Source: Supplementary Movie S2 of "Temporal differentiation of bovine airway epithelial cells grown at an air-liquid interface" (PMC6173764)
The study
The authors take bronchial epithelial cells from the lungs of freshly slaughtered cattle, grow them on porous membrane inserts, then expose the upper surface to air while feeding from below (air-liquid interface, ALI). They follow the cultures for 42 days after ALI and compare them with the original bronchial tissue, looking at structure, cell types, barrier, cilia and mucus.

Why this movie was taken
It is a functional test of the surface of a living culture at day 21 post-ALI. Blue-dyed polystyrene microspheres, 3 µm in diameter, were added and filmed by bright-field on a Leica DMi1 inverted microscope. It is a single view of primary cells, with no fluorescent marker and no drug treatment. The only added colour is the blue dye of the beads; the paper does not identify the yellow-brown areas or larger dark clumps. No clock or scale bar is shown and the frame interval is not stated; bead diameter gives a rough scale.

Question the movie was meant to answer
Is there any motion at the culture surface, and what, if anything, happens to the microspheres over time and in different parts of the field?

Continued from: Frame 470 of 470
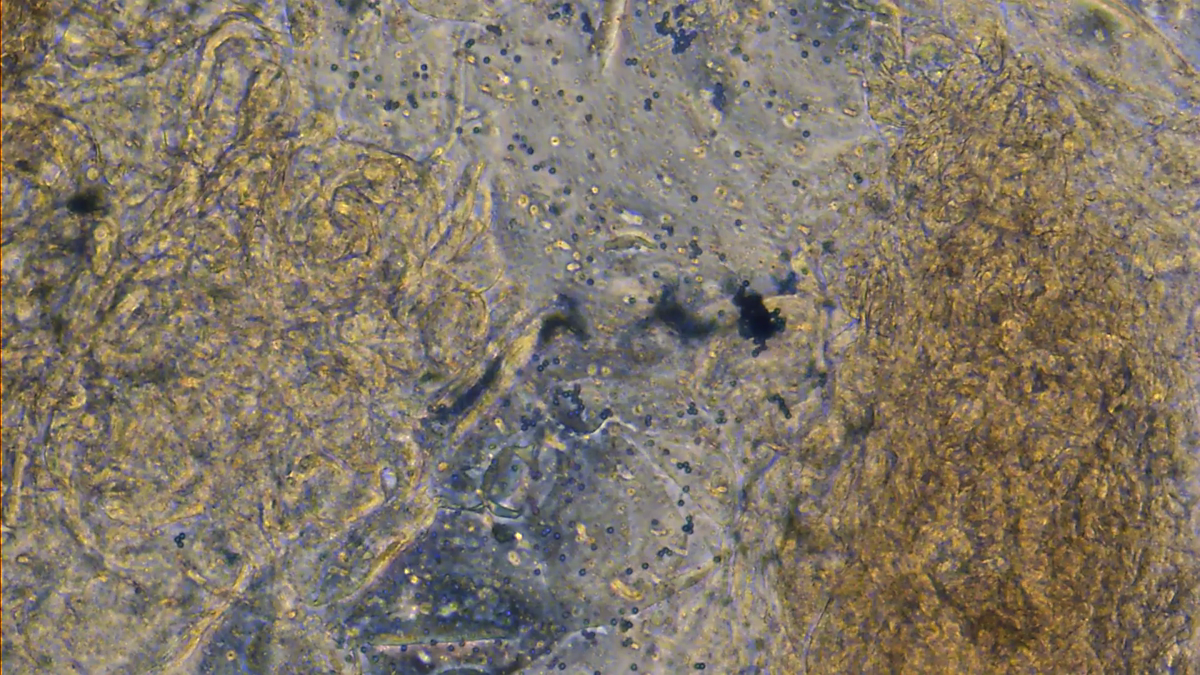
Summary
Airway epithelium clears particles when multiciliated cells beat together and push fluid and mucus along the surface. No cilia are resolved here, so the passive microspheres are the only readout. Times are frame numbers, because the interval is unknown.

From the first frames to the last, one connected stream crosses the smoother zone. Beads below the dark clumps creep toward the lower right edge of the sharpest clump, usually about one bead diameter per 25 frames. There they speed up to around ten bead diameters per 25 frames and divide, some rounding the right flank and others turning left beneath the clump. Above, they slow to about two diameters per 25 frames and fan out toward the left-hand folds, where some leave the field. The compact cluster travels about nineteen diameters (some 56 µm) by frame 287, and the larger group creeps about nine over the whole movie. Beads above move about a sixth slower in the later part, although different beads are then in view.

The clumps, the chain, the core of the small group above the clumps, the dense group highest in the zone and the epithelium hold still. Beads passing the clump come and go at its edges; one lodges on its right-hand lobe near frame 438 and stays. A string of beads meets the small group (frames 342 to 364) and apparently leaves downstream (425 to 446).

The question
The movie answers most of it. Surface motion is clear, directed and sustained, which Brownian motion would not produce. The fate of the beads differs by place: drawn in slowly below, swept fast past the clump, spread above, or held. Few are seen over the thick regions, and a small bead group on the left stays put. The field does not empty, because beads arriving from below replace those that drift away.

The authors' caption attributes the motion to actively beating cilia, and steady throughput fits that. In human cultures, beads did not move noticeably while ciliated cells were few, and flows appeared as cilia density rose (PMC5799192). Still, this movie has no resolved cilia, no no-beating control and no known frame interval, so a passive current is not excluded.

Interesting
First, the flow is focused at one spot and curves around the sharpest clump. A small ciliated patch there could act as a pump, but a gap between ridges would also speed a passive current. I am confident of the paths and the acceleration, unsure of the cause. Locally organised beating produces curved and circular bead paths in human cultures (PMC5799192). Test: map bead velocities with and without arrested cilia, film fast enough to see beating, then stain acetylated tubulin.

Second, the clump lies where the streams converge and catches at least one bead. It may have grown from beads delivered by the flow, probably bound by mucus. I am confident of the one capture, but its earlier growth is a guess. Test: film from the moment of bead addition, then add a mucolytic.

Third, mobile beads touch or pass held ones without stopping, while the larger group creeps at a quarter to a third of the cluster's pace. Attachment to cells or mucus, or a deeper position, could explain this. I am confident of the different speeds, unsure of the cause. Test: compare plain with PEG-coated beads at several focal depths and stain mucins.

